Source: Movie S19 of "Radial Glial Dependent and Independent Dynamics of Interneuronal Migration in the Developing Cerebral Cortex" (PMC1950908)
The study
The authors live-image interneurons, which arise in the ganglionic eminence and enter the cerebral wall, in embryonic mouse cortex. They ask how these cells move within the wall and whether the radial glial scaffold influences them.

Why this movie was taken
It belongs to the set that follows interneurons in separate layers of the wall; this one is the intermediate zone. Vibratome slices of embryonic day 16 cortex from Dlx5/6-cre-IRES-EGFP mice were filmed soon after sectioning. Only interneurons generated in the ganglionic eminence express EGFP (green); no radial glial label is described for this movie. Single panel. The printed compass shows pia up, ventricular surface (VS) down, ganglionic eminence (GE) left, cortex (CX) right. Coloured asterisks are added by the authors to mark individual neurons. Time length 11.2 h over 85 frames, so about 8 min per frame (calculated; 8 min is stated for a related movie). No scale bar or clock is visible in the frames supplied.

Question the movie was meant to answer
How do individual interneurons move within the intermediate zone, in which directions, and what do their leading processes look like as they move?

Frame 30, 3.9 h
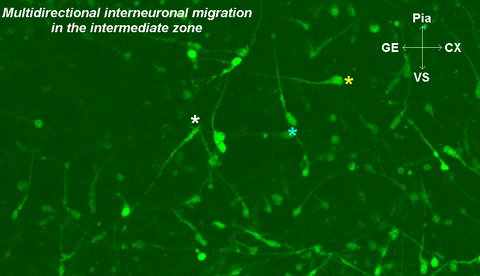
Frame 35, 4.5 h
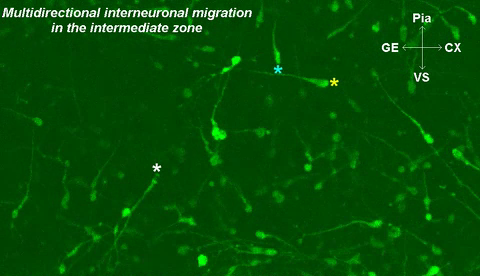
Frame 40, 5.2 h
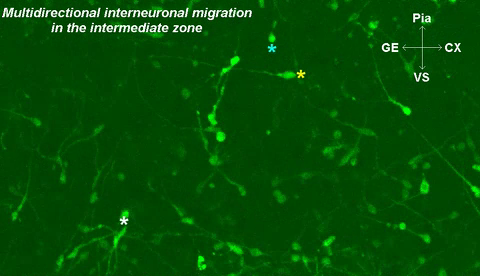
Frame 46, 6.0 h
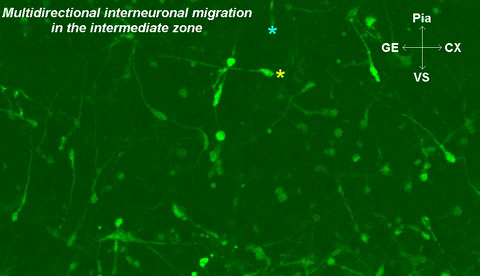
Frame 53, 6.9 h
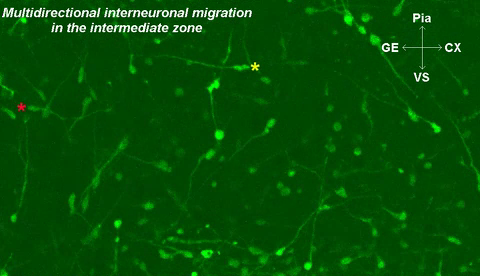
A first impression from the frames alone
The same tangential path appears to be used in opposite directions about 5–6 h apart. At about 3.7–4.8 h a dim eminence-bound neuron extends a thin process from near the dim column, through the fixed spot, to the bright round cell, and draws its soma along it. At about 9.6–10.7 h the cortex-bound starred neuron sends its process from the round cell, close past the same spot, to the dim column. Both routes link the same landmarks with opposite headings, although the second rises slightly toward the pia. Inference: a lasting unlabelled track, such as an axon bundle, glial process or vessel, may fix the path without setting direction. The notes described each passage separately and did not connect them.

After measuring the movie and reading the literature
Two neurons, one route, opposite ways: unproven track
In one brain-slice movie, one pair of migrating interneurons passes along nearly the same line in opposite directions about five hours apart, but whether a hidden track guides them was not tested and chance crossing explains the pair at least as well.

What decides this cannot be measured here: the movie has no depth series and no label for axons, glia or vessels. The one general test available, whether old paths are reused more than chance, showed no excess. The claim therefore rests on 1 pair of neurons in 1 recording.

Both passages are real. In the first, a dim eminence-bound neuron stretches a process through a fixed bright speck to a stationary round cell and follows it; its body crosses the speck at frames 33-34 and passes the round cell at 39-40. In the second, the red-starred neuron sends a process from the round cell past the speck to a dim cell in the column by frame 76. Its body passes the round cell at 77-80, but the movie ends before it reaches the speck.

How well the routes agree depends on registration, because the tissue deforms. Aligned on the speck, the traces lie 2.7 px apart on average; aligned on the round cell, 10 px. Segment by segment, the best offsets resemble the movement of the nearest landmarks, leaving a mismatch of about 3 px against a body about 10 px wide (width by eye). The late process nevertheless bows up to 7-9 px away beside the round cell, and west of x about 170 the routes separate.

Shifting the early path elsewhere rarely reproduces such a match: at most 0.3% of positions in late windows, up to 3.3% in any window. But the pair was picked after the whole movie had been seen, and with some 30-60 candidate paths about 0.1-2 chance matches are expected (inference). In the general test, 4 of 64 old paths were later refilled, against 2-9 of 46-61 after sideways shifts; S17 gave 2 of 23 against 0-3. That test lacked drift correction and could miss a few special tracks. Soma linking was uninformative.

S20 is the same recording. S4 shows two neurons using one labelled radial glial strand in opposite directions, which makes direction-neutral substrates plausible, though in the radial orientation. The paper reports two-way tangential traffic in this layer and notes that such cells are thought to follow axons; I found no mention of this pair. Searches gave no direct match, though they reach mainly abstracts.

I judge coincidence in a crowded, two-way layer somewhat more likely than a lasting track, about 50 to 35. The decisive test is three-dimensional imaging with labelled axons, with paths chosen before later traffic is seen.

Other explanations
1. A lasting unlabelled tangential track, most plausibly an axon bundle (about 35%). For: close local match; the paper cites corticofugal fibres as substrates for these cells; one glial strand carries cells both ways in S4. Against: no measured excess of reuse (4 of 64, a check, weak test), routes diverge at the west end, no axon label. A layer full of parallel axons could give such passages without one special track.
2. Different depths, overlap only in projection: cannot be separated from the best explanation and is included in its 50%.
3. A trail left by the first neuron (about 5%). Against: no EGFP thread is seen between passages; path coverage is 0.06-0.17 at f56-62.
4. A radial glial process (about 5%). Against: the route is tangential and would cross such processes.
5. Display or tissue-warp artefact (about 5%). Both neurons are plainly visible; warp affects only the exactness of overlap.

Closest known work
Nearest: PMC1950908 (the source, opened): opposite tangential headings in the same layer, and two-way use of one radial glial strand (S4). What differs: S4 is radial, labelled and nearly simultaneous; what is left as new is one tangential pair about five hours apart with no identified substrate. PMC3236753 (opened by keyword): multidirectional tangential migration in neonatal marginal zone in vivo; the passages shown contain nothing on shared paths. PMC10538647 (opened by keyword): review of tangential migration, including movement along radial microvessels; the passages shown have no opposite-direction reuse. PMC5167520 (not opened, abstract opening only): thalamocortical axons follow similar trajectories to interneurons and affect their radial dispersion.

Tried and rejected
Rigid alignment on one landmark: rejected, because landmarks moved relative to one another by up to about 20 px. First automatic spot tracking was captured by another object after about f53 and was redone forwards and backwards with agreement. Automatic soma linking gave only 24, 9 and 22 motile tracks in S19, S17 and S14 and zero opposed pairs, with nulls also near zero; it did not report the known pair, so it is uninformative. One ridge script failed on a library argument and was rewritten. The ridge-reuse test found no excess but is weak: no drift correction, few paths, and not confirmed to recover the known pair. S20 was rejected as a replicate.

